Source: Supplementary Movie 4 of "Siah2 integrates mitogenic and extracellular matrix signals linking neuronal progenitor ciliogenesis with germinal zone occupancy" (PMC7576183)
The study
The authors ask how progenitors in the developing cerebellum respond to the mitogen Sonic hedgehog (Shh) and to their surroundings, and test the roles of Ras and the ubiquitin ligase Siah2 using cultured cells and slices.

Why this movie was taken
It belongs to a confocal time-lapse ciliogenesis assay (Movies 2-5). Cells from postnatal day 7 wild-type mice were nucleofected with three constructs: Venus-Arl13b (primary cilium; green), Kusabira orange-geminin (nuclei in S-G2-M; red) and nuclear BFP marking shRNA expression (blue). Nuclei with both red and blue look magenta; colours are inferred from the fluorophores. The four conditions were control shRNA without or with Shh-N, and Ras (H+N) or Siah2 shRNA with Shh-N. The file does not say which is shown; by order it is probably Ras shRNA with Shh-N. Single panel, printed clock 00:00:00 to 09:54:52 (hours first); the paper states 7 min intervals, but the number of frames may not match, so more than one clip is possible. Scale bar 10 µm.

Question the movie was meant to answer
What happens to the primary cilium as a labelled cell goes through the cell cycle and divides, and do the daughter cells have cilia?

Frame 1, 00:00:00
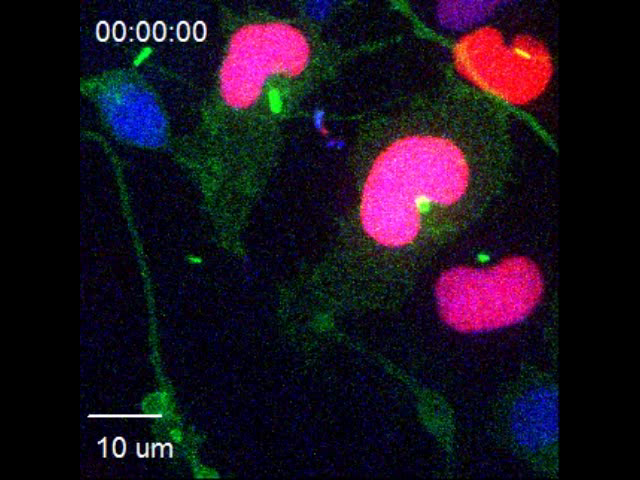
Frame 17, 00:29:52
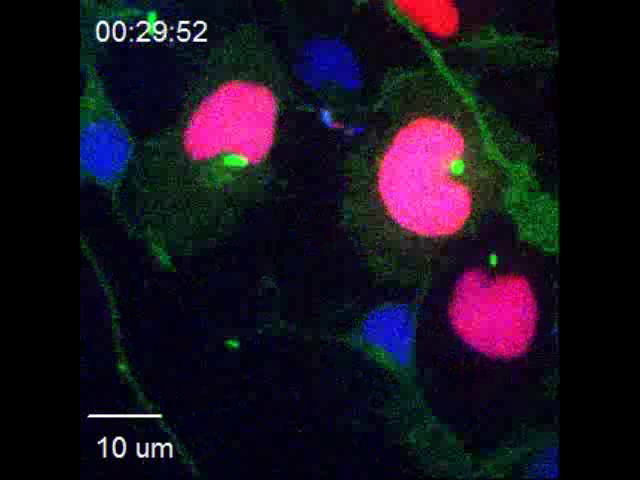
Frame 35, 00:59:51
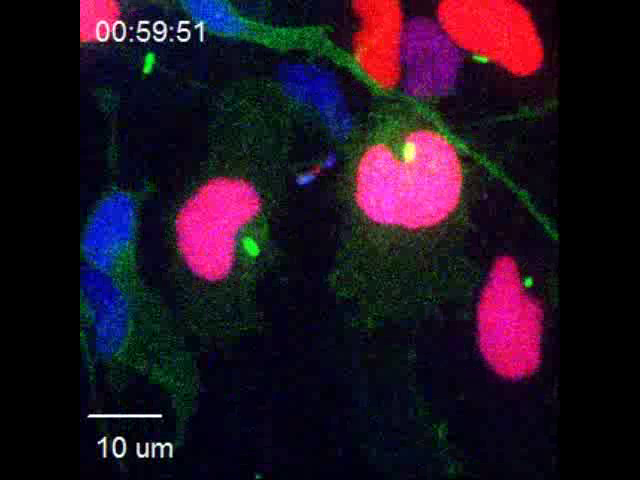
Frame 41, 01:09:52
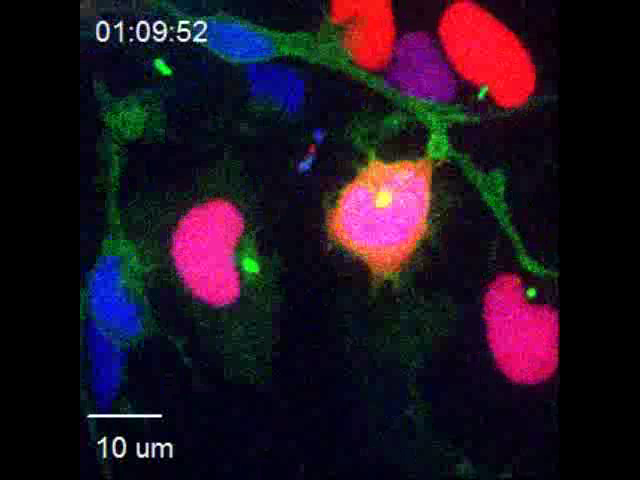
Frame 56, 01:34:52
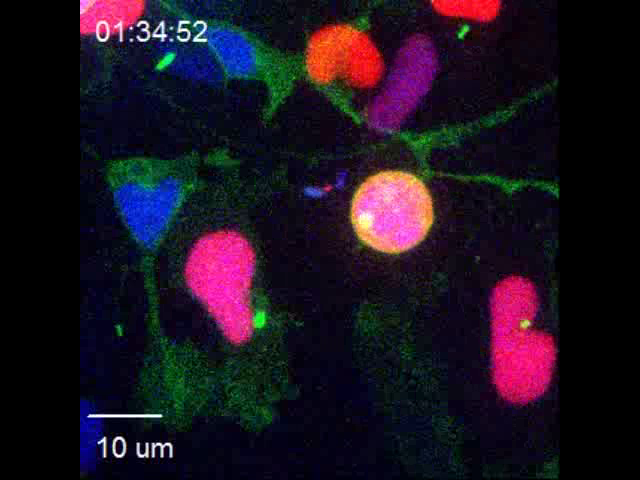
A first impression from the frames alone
Among geminin-negative cells, clear rod-like cilia belong to BFP-negative cells; BFP-positive cells show haze or transient dots. Seen: a ciliated cell near the upper left starts without geminin or BFP and keeps a rod or dot cilium throughout, gaining geminin on the way. A second small Arl13b rod at lower left in the first hour also has no marked nucleus. The many BFP-positive, geminin-negative cells, including division products, show cytoplasmic Arl13b and no lasting rod that can be assigned to them. BFP-positive cells with strong geminin are clearly ciliated. Inference: the marked cells may lack the cilium specifically after division, as expected if the presumed knockdown blocks rebuilding but not maintenance of an existing cilium. Two confounders are serious. An unmarked cell without a cilium would be almost invisible here, and many BFP-positive cells may be postmitotic neurons, which lose cilia anyway.

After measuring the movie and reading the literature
Cilium contrast depends on which cells are visible
In this movie most shRNA-marked cells outside S-G2-M show no lasting cilium while about two unmarked cells do, but unmarked cells outside S-G2-M can be seen only if they have a cilium, so the contrast cannot show that the knockdown removes cilia.

Two tests that this finding needs cannot be run: there is no dye for all nuclei, so unmarked cells without a cilium cannot be counted, and no neuron marker.

Granule neuron progenitors use a cilium to sense Shh. The first reader noted that, among cells without geminin (the S-G2-M marker), clear cilia belonged to cells without the BFP shRNA marker, and suggested that knockdown prevents rebuilding after division. The movie is Ras shRNA with Shh-N: Fig. 5b shows the same field and clock. It has 120 time points at 5 min.

Seen. One upper-left cell keeps a cilium for about nine hours while its nucleus gains geminin with almost no blue. In four snapshots 0 of 20 outlined marked, geminin-negative nuclei have an assignable rod. A real cilium pasted beside such nuclei is recovered 57 of 58 times at full brightness, but 36 of 58 at half and 1 of 58 at quarter, so bright cilia would be seen and dim ones missed.

Against it. In 2 of 3 divisions one sister carries a dot for about 50-70 min; at least one of these pairs is so dim in BFP that the count of 20 leaves it out. One cell with weak BFP and weak geminin keeps a cilium for about three hours.

Why the contrast cannot carry the interpretation. The unmarked group is 2 cells, both noticed only through their cilium. In control shRNA with Shh-N, 0 of 9 outlined non-daughter marked nuclei have an assignable rod, and rods without a marked nucleus also occur; without Shh-N it is 0 of 21. The idea that most such cells are maturing neurons, which lose cilia, fits their shape but is untested. Against a pure visibility account, both daughters in the control + Shh-N movie are marked, geminin-negative and clearly ciliated.

What differs is the daughters: 2 of 2 with lasting rods in control + Shh-N, 0 of 6 here. That direction is already published: failure about 48% with Ras shRNA against 30% (Fig. 5a), and ciliated cells about 21% against 37%. One control division against three is too few to add to it. The one-sided dots resemble the known head start of one sister; whether they are remnants is untested, and EM of tissue found none in mitosis.

The automatic score was near chance for marked geminin-negative cells in every movie, but also for visibly ciliated cells in Movie 3, so it is not used to compare conditions.

Conclusion: one arm of the contrast is selected by its own outcome; the informative part, the daughters, belongs to the source paper.

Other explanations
(1) Ras knockdown blocks rebuilding but not keeping a cilium, as the main cause of the contrast (about 25%; may overlap with A). For: marked geminin+ cells are ciliated, 0 of 6 daughters has a lasting rod, Fig. 5a and Supp. Fig. 7. Against: 0 of 9 non-daughter nuclei ciliated in control + Shh-N and 0 of 21 in control without Shh-N; 2 of 3 divisions make a dot. 'Keeping' was not tested.
(2) Haze hides cilia: about 10%. Full-size no (57/58); half-size partly (36/58); dim yes (1/58).
(3) 'BFP-negative' cells carry faint or invisible shRNA marker. Blue 16-37 against 12-14 leaves this open.
(4) Wrong assignment in a flattened image: real for the automatic score.
(5) Daughter dots are an inherited remnant or an early cilium in one sister: untested, no centriole marker.
(6) Bleaching: red falls after about 5 h, green p99 stays about 119-184; unlikely for missing cilia, but it blurs the geminin-weak class.

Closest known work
Nearest: PMC7576183 (source, opened in part): same cells, daughters fail to form cilia more often with Ras or Siah2 knockdown; differs only in having no unmarked comparison.
PMC11320830 (passages opened): mouse cerebellum in tissue; 94% of outer-layer progenitors ARL13B+, 75% of p27+ inner-layer cells, 12% and 10% deeper; cilia fully resorbed in mitosis, in contrast to its reading of the source paper. Not live, no knockdown.
PMC3491994 (passages opened): one daughter ciliates first (93% of IMCD3 divisions; 88% single-ciliated pairs in neural tube), like the one-sided dots; different tissue.
PMC11670249 (abstract only): permanent cilium loss in granule neurons.
Left as new: only the unmarked-cell comparison, which has no denominator.

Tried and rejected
Automatic spot scoring is coarse support only: it misassigns flattened cilia, counts neurite swellings, drops dim-BFP nuclei, and in Movie 3 scores BFP+ geminin+ cells at chance (0.18 vs 0.18) though their cilia are visible, so it cannot compare conditions. My earlier wording that unciliated marked cells are 'equally common' in control is withdrawn: Movie 3 daughters are ciliated. Local tracking failed on the third division's dot and on the lower-left rod outside k8-9. Dim-nucleus lookup for the upper-left cell before 5 h hit other objects and was not used. Haze hiding full-size cilia was tested and rejected.

